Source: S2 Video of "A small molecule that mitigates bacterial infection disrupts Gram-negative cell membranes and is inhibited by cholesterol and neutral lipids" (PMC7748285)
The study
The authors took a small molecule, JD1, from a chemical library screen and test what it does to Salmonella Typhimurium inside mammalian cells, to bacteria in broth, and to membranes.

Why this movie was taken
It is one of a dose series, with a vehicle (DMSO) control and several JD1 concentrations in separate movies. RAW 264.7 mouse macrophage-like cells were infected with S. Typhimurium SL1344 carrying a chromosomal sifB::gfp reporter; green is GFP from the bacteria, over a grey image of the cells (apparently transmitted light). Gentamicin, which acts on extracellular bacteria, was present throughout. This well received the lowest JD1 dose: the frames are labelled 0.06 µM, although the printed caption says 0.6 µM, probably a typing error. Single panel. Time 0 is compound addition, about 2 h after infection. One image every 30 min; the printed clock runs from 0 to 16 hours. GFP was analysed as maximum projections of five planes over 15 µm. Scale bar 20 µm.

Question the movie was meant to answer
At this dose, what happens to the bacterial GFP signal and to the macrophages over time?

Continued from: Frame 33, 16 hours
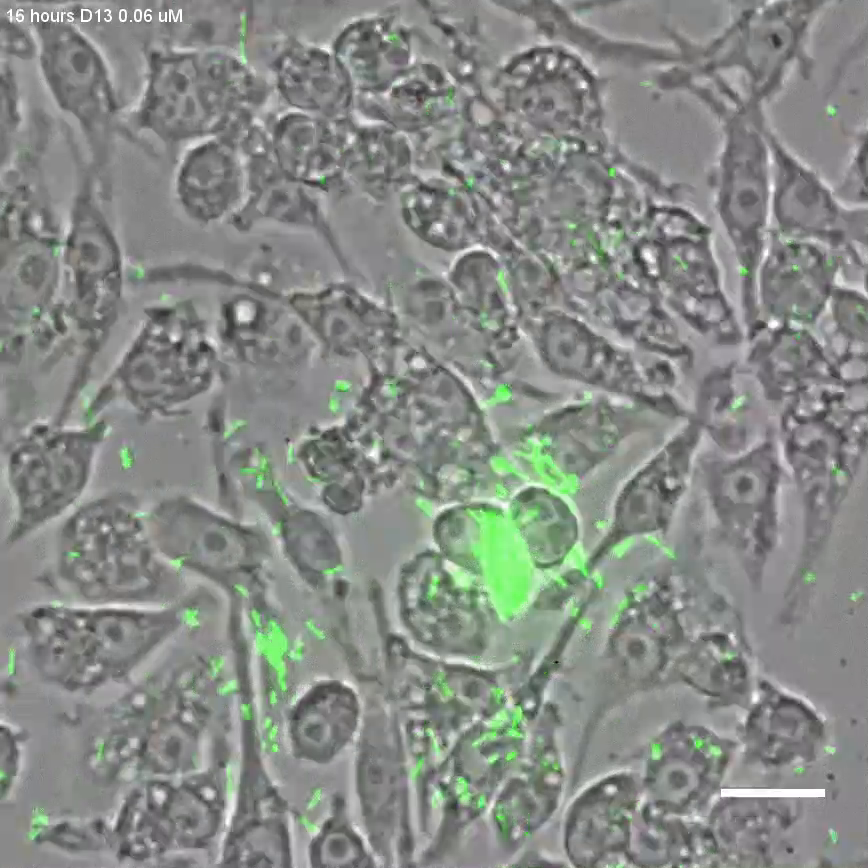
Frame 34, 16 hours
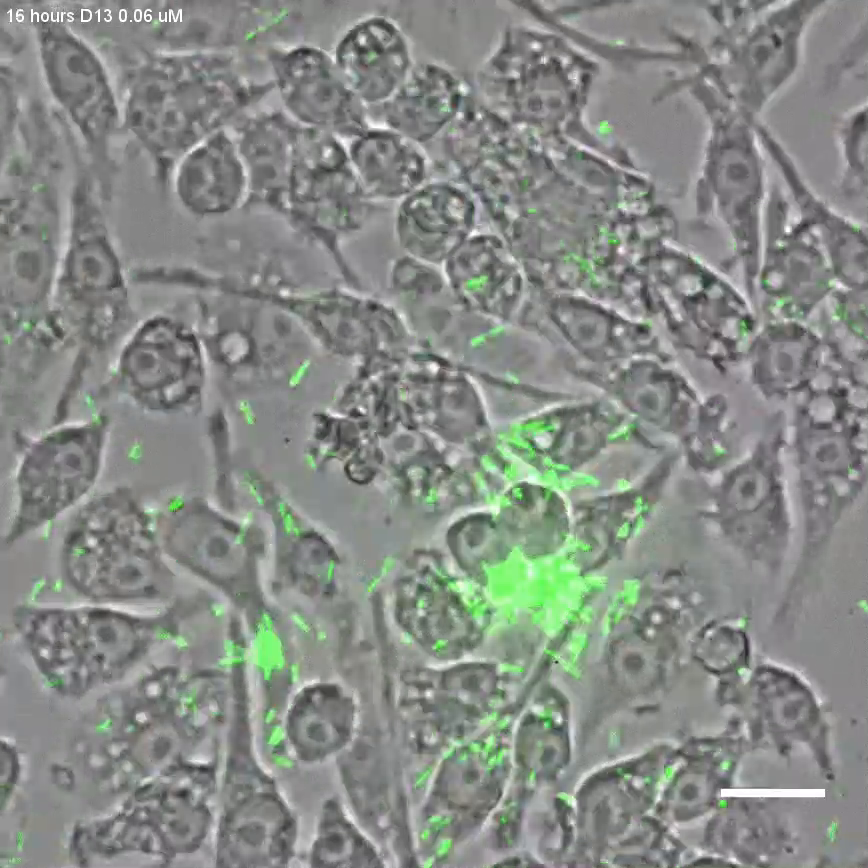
Salmonella in the remaining packed mass are now coming loose, so the second burst I had not seen at the last note has probably begun. In about half an hour the smooth sifB::gfp body becomes a jagged, broader clump with single rods projecting from its edge. Loss of the vacuole or host membrane that held them together would explain this better than growth. A pale, rounded bulge beneath the clump may be ballooned host membrane, as in lytic death, but out-of-focus cytoplasm is possible. The two rounded bodies beside it keep their outlines, so which cell failed is unclear.

More rods lie over neighbours above and to the right, and the vacuolated macrophage beside the clump has rods along its facing side, consistent with adhesion or uptake. The blebbed cell has collapsed into dark fragments, supporting death. Most other macrophages remain attached, many vacuolated: at this dose, bacterial expansion and local host failure both proceed.

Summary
Macrophages engulf Salmonella into an acidifying compartment. From other work, the bacteria sense this and switch on SPI-2 genes such as sifB to build a replicative vacuole; here sifB::gfp reports that program, though stable GFP can outlast it. At 0 hours a minority of macrophages hold a few foci. By 2 hours the signal rises unevenly, and by 5 hours extra rods show replication, strongest in two adjacent hosts. By 7 hours each of these holds a packed mass, while most other cells keep scattered rods or almost none. From 8 to 14 hours the two masses stay largely compact, loosening at times in one host, but keep widening, while the burden elsewhere levels off and then slips by about a third in area. At 14 hours rods scatter within one half-hour: release, not growth. At 15 hours one smooth mass remains; by the last image it has become jagged, probably a second release. Meanwhile macrophages move, apparently divide and become more crowded. Many vacuolate late, and at least one GFP-poor cell fragments.

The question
At this dose, bacterial GFP rises, very unevenly. The 0 and 7 hours frames show few foci becoming two packed masses plus scattered rods; total GFP area is then nearly flat from about 8 to 14 hours, because growth in the pair is offset by losses elsewhere. The 15 and 16 hours frames show released rods spreading, so the near-doubling then is mainly redistribution. Most macrophages stay attached and increase in number, though many vacuolate and local failures occur. The vehicle (DMSO) movie covers a similar GFP area at 7 hours but keeps climbing, to about three times this one's at 14 hours and more at the end, with many packed hosts and several bursts. In the higher-dose movies (0.18 to 5 µM) the GFP area peaks lower still, and from 0.56 µM it then declines. This fits partial inhibition at the lowest dose, mainly fewer hosts filling up, but one field per dose with unequal starting loads cannot prove it. The printed 0.06 µM is probably right, since the other doses (0.18, 0.56, 1.7, 5.0 µM) rise in threefold steps from it.

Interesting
First, the two heavily loaded hosts keep rounded outlines after rods scatter. This could mean a local tear, an intact corpse or expulsion from a living cell. Similar bursts occur in the DMSO movie, so JD1 is not needed for them. Release is fairly certain; its mechanism is not. Propidium iodide, caspase-1/gasdermin D-deficient hosts, and LAMP1 or galectin-3 imaging would separate cell lysis from vacuole rupture.

Second, some GFP-bright rods approach 10 µm (7, 12 and 15 hours), one lower-edge host keeping long ones for hours. Host oxidants may block septation; rods of 7 to 8 µm also appear with DMSO, so JD1 is not required, though it could contribute. Elongation is moderately sure, since rods end to end could mimic it. Membrane and DNA stains and NADPH oxidase inhibition would test this.

Third, many macrophages gain pale vacuoles late, including GFP-poor ones (15 and 16 hours). Vacuolated macrophages are also plain in the DMSO movie, which argues against a specific JD1 effect; and in later work intracellular Salmonella are reported killed at JD1 concentrations about 30-fold below those that disrupt host membranes (PMC8510524). Macropinocytosis, lysosomal swelling or crowding stress are likelier guesses. Dextran uptake and LAMP1 staining in uninfected cells, with and without JD1, would help.

